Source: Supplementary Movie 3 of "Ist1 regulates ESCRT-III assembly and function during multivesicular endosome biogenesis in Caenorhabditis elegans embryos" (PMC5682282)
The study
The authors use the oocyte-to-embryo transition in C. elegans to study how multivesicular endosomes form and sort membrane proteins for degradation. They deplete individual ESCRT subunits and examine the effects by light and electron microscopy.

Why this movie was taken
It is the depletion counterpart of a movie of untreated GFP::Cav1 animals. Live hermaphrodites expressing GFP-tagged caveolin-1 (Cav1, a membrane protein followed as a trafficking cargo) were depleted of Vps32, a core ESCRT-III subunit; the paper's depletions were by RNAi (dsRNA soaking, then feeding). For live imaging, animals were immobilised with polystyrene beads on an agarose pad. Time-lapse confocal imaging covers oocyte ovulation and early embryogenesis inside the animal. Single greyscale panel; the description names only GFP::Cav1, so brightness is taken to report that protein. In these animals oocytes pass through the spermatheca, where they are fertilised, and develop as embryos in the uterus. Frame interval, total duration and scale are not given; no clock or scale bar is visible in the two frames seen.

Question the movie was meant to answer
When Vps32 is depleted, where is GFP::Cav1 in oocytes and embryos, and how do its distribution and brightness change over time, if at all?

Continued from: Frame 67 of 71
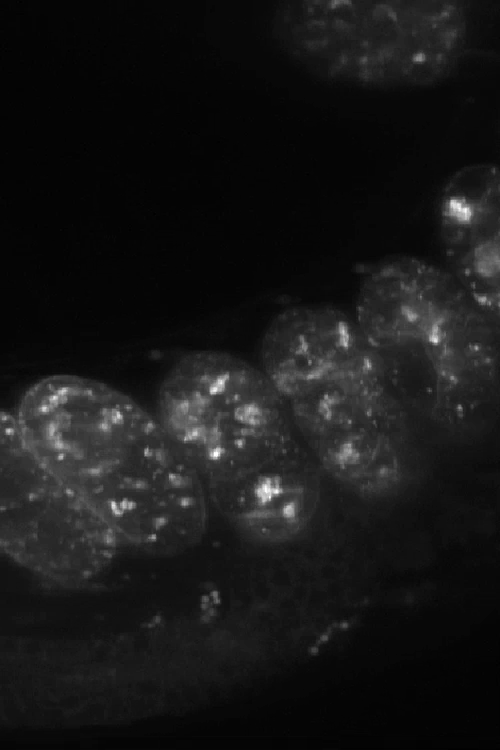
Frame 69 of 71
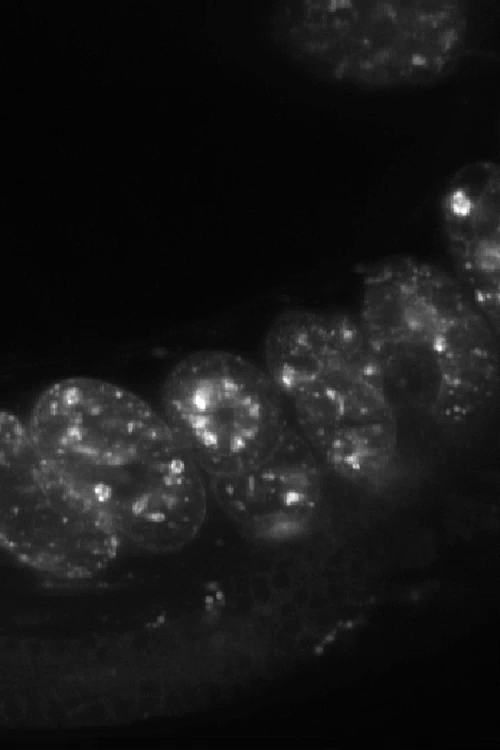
The middle two-cell embryo probably rolls or shifts through the focal plane, exposing different endosomes. Between frames 68 and 69 several clumps in its larger cell give way to a tight, bright ring around a Cav1-poor centre, while the smaller cell's compact cluster is replaced by smaller, dimmer bodies. The ring resembles endosomes gathered around a nucleus or its centrosomes, as seen in this cell before, but transport is not needed to explain changes in both cells within one frame. A membrane between the two cells is now clearer, supporting completed first cleavage.

In the neighbour that recently relaxed its pseudocleavage-like narrowing, endosomes continue moving inward. Those in its far half collect around a hazy area, perhaps a pronucleus or centrosome, while the arc at the other end breaks up.

The older embryo rearranges its clumps and its upstream cell is again notched. A faint curved boundary near its other end at frame 68 could mark a further division, though focus may reveal or hide it. The newest embryo still has scattered puncta. Cav1 remains in bright bodies in the older embryos, again favouring stalled degradation.

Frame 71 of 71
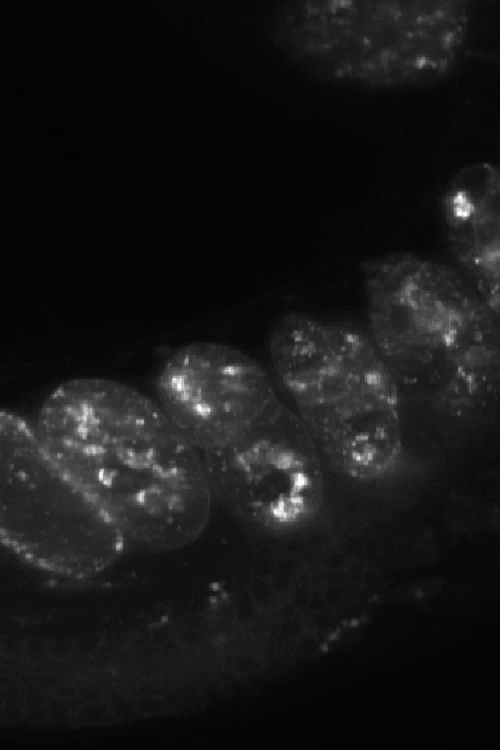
The newest embryo is bringing its Cav1 store to the cell surface. Scattered puncta thin out through frame 70, and by frame 71 a patchy cortical band surrounds a nearly clear interior. Cortical granules are probably docking and starting to fuse, though the rim is not yet continuous. This comes about 14 frames after arrival, close to its predecessor's timing, so delivery again appears to tolerate Vps32 depletion.

In the middle two-cell embryo, the larger cell's ring opens and shrinks to a few clumps, while the smaller cell abruptly shows a bright arc around a round, Cav1-free area, probably its nucleus. Such opposite, abrupt changes suggest the embryo is still rolling through focus. A clear membrane separates its two cells, so first cleavage is complete with bright Cav1 in both. The older embryo's notch smooths out, leaving its further cleavage unproven.

Across the movie, Cav1 is released and internalised but stays in endosomes past first cleavage. With untreated embryos clearing it within the one-cell stage, this points to failed ESCRT-dependent degradation.

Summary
The gonad feeds oocytes through the spermatheca into the uterus, so neighbouring embryos show successive stages of Cav1 traffic. On arrival each embryo holds Cav1 in scattered puncta, probably cortical granules. One embryo delivered it to a continuous plasma-membrane outline by frame 15 and the next by frame 40; a third was gathering it at the cortex at frame 71. Surface Cav1 was then retrieved (frames 4–10, 20–26 and 47–57 in three embryos) into spots beneath the membrane that became fewer, larger and brighter, probably endosomes fusing.

As the cortex ruffled and pinched (frames 7–19, 29–45, 56–67), probably during pseudocleavage, endosomes moved inward and clustered around probable pronuclei or spindle poles. Two embryos then cleaved, at about frames 28–41 and 52–60, with bright Cav1 in both daughters. An older embryo, divided by frame 19–23 and probably at three or more cells by frame 57, also kept Cav1. Exocytosis and uptake therefore proceeded after Vps32 depletion, while internalised cargo persisted, consistent with failed ESCRT-dependent sorting for degradation.

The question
In newly arrived embryos Cav1 is in puncta (frames 1 and 57–70), then on the plasma membrane (19, 41), then in cortical endosomes (10, 26, 57), and finally in large internal clusters or rings that last into two-cell and older embryos (41, 57, 71). In the embryo followed from exocytosis through first cleavage, mean in-plane brightness rose from about 48 to 70 (arbitrary units, frames 22–50) as endosomes filled the section, and was still about 70 at frame 71. In the untreated companion movie, one embryo follows the same route from surface to cortical endosomes, but its mean brightness falls about fourfold (from about 38 to 9) between pseudocleavage and the first mitosis, leaving almost no endosomes. Depletion of ESCRT-I subunits likewise leaves delivery and uptake intact but keeps Cav1 on internal membranes beyond two cells (PMC1978536). Persistence is therefore clear. Slow or partial loss remains possible: the oldest well-seen embryo fell from about 69 to 54 over frames 22–28, partly in one focal-like step, and stayed near 50 to the end. Single-plane imaging, rolling embryos and one control animal with different settings limit the comparison; lysosomal delivery and endosome structure are not shown.

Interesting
Exocytosis came about 16 frames after arrival in one embryo and was starting at about 14 in the next; the first embryo had already arrived at frame 1, so its delay was at least 14. Successive arrivals were at least 23, then about 33 frames apart. Release may thus follow each embryo's own meiotic clock rather than the ovulation rate, as the known role of separase in anaphase I exocytosis would predict. Confidence is moderate, from few embryos; image labelled chromosomes alongside Cav1 in many depleted embryos.

Endosomes repeatedly gather around probable nuclei, then break into clumps near division. In wild-type zygotes, early endosomes move rapidly to centrosomes (PMC1876258), a movement needing dynactin (PMC5552355), so swollen endosomes may still engage that transport without Vps32. The smaller lobe often holds the more compact cluster, whereas wild-type early endosomes are enriched anteriorly, hinting at altered inheritance. Confidence is low to moderate, because focus shifts mimic such changes. Three-dimensional imaging with tubulin and nuclear markers, plus acute dynein inactivation, would test it.

Embryos cleave despite depletion of ESCRT-III. In C. elegans, ESCRT acts late, in abscission and midbody release after the ring has closed (PMC5087666), so furrowing need not depend on Vps32, and incomplete depletion is also possible. Whether daughters fully separate is unknown; no midbody is visible. Measure residual Vps32 and follow membrane and midbody markers with a cytoplasmic diffusion assay between sisters.

